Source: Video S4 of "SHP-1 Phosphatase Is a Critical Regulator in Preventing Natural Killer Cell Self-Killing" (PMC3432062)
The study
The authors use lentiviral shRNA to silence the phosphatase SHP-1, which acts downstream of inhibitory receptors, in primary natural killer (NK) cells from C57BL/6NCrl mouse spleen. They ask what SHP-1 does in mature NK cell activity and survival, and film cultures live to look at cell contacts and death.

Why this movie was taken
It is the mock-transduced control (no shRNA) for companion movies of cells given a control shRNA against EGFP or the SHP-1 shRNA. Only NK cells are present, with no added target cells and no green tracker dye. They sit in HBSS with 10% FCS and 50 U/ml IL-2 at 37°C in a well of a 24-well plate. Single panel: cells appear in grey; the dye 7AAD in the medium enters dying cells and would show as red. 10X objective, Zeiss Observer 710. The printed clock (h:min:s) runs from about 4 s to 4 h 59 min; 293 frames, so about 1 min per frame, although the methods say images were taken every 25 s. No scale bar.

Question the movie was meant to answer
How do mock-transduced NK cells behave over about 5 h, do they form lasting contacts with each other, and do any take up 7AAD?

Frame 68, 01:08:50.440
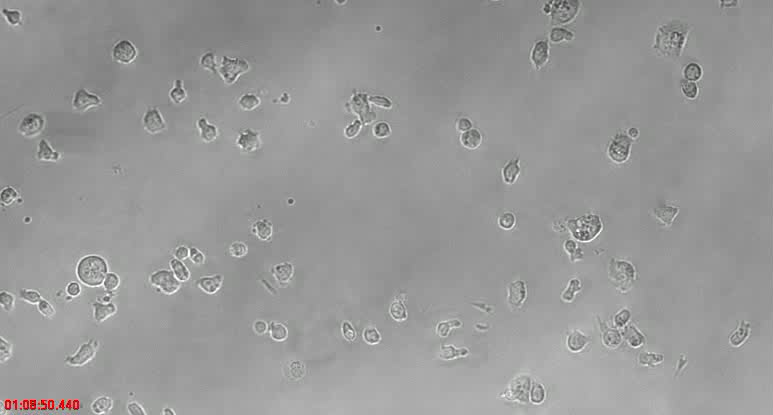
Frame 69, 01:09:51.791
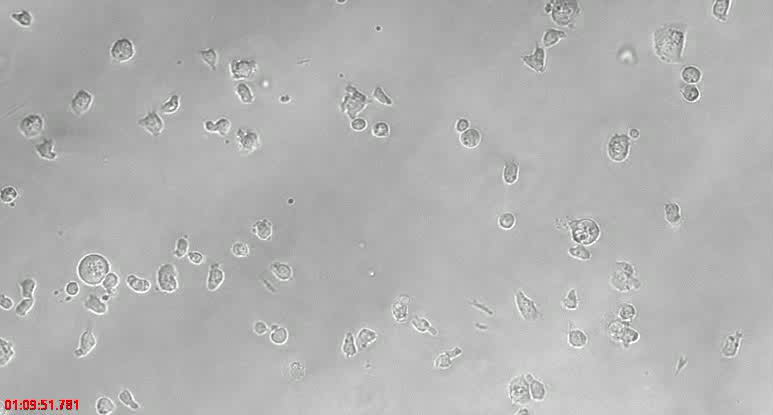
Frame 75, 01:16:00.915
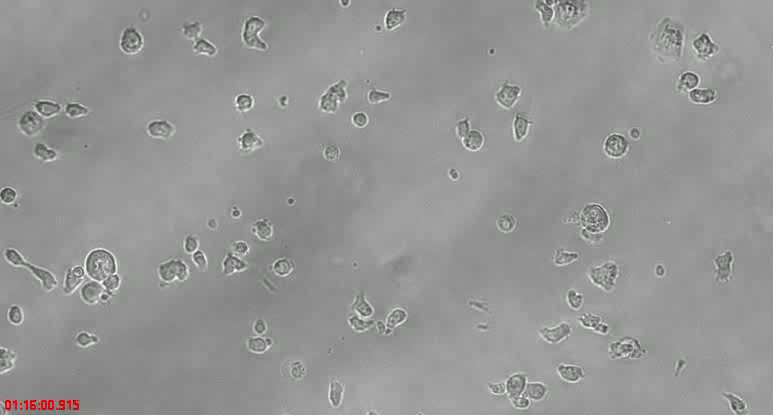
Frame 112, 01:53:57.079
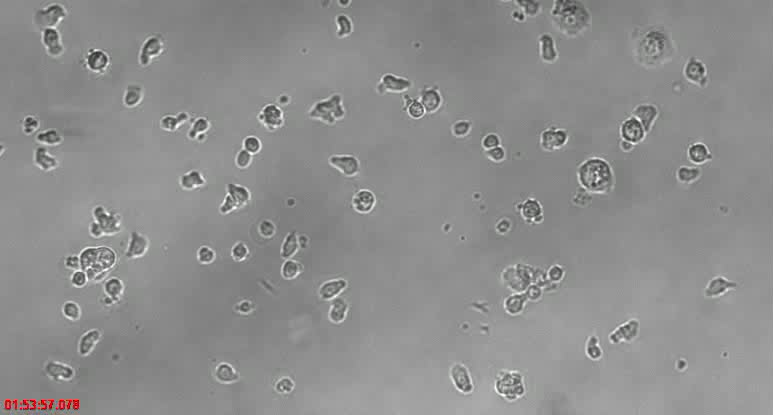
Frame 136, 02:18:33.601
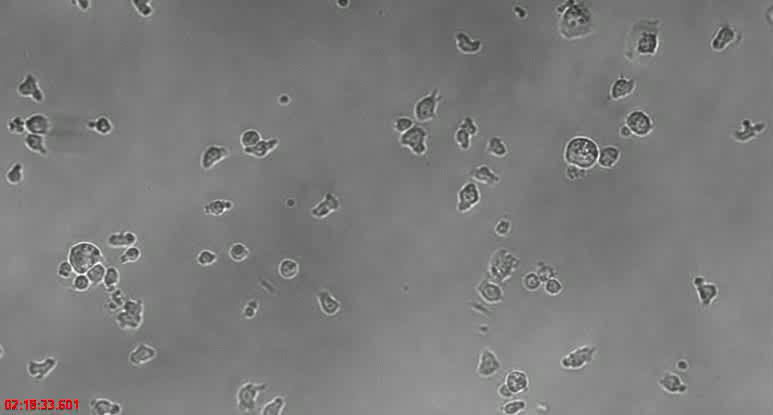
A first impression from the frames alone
A smooth, rounded large cell blebs violently, becomes two-lobed, then returns to one round cell: possible failed division. Seen: the cell is smooth, round and sharply outlined by frames 67-76. A clear dome bulges beside a smaller granular body at frame 84, and lobes are present through frames 92-109. At frame 112 it is broad and two-lobed, and by frames 126-136 it is a single large round cell. Known: mitotic cells round up, and failed cytokinesis can involve polar blebbing followed by regression to one binucleate cell. Inference: rounding, blebbing, two lobes and re-fusion in that order fit a failed division better than terminal apoptosis, because the cell keeps a sharp outline for almost three more hours. Adhering cells overlap it, so the two-lobed stage could be partly a neighbour.

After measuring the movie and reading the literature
Large cell blebs wildly, then rounds up again
In a control culture of mouse immune cells, one large round cell threw out big membrane bubbles for about half an hour and became round again; four cells in two companion movies did the same and two of those later burst, so the sequence points to slow death more than to a failed cell division, although this particular cell was still intact when filming ended.

The observation holds; the division reading does not. No DNA dye, caspase or annexin signal exists for this cell, and its death was not seen.

A large cell near the left edge of the mock movie keeps a smooth outline until frame 82. From 85 its outline is lost in large blebs that come and go within about a minute on all sides. The core recovers a rim at 108-111, is briefly two-lobed at 112-113, and is one round cell by about 120-126. It stays round to the end, about three hours. Its diameter is 29-30 px before and 28-29 px after. Drift and duplicated frames are excluded.

Failed cytokinesis predicts a furrow first and polar blebs. Here blebs are multi-directional from the start, no sustained furrow is seen, and two lobes come only at the end. The cell was roughly round from frame 1.

The same course, round to blebbing to round, was seen in 5 of 7 cells followed: one in S4, two in the shEGFP control, two in the SHP-1 movie. They were picked by eye, so this is no rate. Two of the five later lysed: one S5 cell after about 27 quiet minutes and one S6 cell after about 67. So re-rounding is not proof of survival. Against the death reading, three of five had not lysed, and the S4 cell outlasted both quiet phases by far. Apoptotic blebbing followed by a quiet phase is therefore favoured (about 62%), with true recovery from sublethal injury the main rival (about 23%). What starts it, including NK contact, is untested. Interior motion did not separate the readings, because a control cell changed similarly, and 7AAD is uninformative in S4.

The S6 cell can be followed frame by frame as it drifts across the field at 74-80. By place, size and clock it is the cell of Fig 5C-D, shown there as a conjugate that is killed. It had blebbed about an hour before that picture. An earlier attached cell may have hit it, so self-killing is not refuted.

The paper reports no conjugates or killing in controls, but 13.6% apoptotic mock cells. Figs 3, 5, 6 and S2 were opened; none shows the S4 event. Blebbing in NK-target death, reversible lymphocyte damage and recovery from blebbing are known. What remains is a timing caution for these movies.

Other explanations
1) Sublethal NK hit or stress with true recovery, about 23%. For: small cells attached throughout, intact outline for about 3 h, 3 of 5 cells not lysed. Against: 2 of 5 lysed after the same course; no spreading or crawling afterwards. 2) Failed cytokinesis, about 5%. For: round before, two-lobed at 112-113, one round cell after. Against: roughly round from frame 1, blebs in all directions, no sustained furrow, two-lobed only at the end, 0 of 5 cells seen to divide. No chromosomes resolved, so not excluded. 3) Non-lethal blebbing from imaging or buffer stress, about 7%: onsets are unsynchronised and 2 of 7 followed large cells did not show it (S4 second large cell, irregular contour only at 39-70; S6 right-edge cell, mild changes). 4) Neighbour overlap alone, about 3%: neighbours add lobes at 83-84, 99-108 and 113-119, but the cell's own rim is lost at 85-95.

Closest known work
Nearest opened: PMC8410835, CTL contacts cause perforin-dependent, reversible damage in tumour cells (nuclear leak recovers, median 49 min); same idea of damage and recovery, other cells and reporters. PMC10329692 (opened): SH-SY5Y cells recover from blebbing after ethanol washout; same reversible blebbing, other trigger. PMC3464457 (opened): NK-target death recognised by bright-field blebbing; same readout, no re-rounding in passages read. Abstracts only: PMC5655817, PMC12401683, cytokinesis-failure papers. What is left as new: only the timed sequence in these particular NK cultures, including the cell of Fig 5C-D.

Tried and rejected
Failed division (above). Splice, duplicate frames, drift. Neighbour overlap alone. Interior motion as a death test: control cell changed similarly; first run with a misplaced control discarded. No 7AAD as evidence of life: no red in sampled S4 frames. A small S6 cell lobed at about 136-158 was not counted because it was sampled sparsely. The ring detector saturated at its smallest radius and score cap, so only its positions, checked by eye, are used.

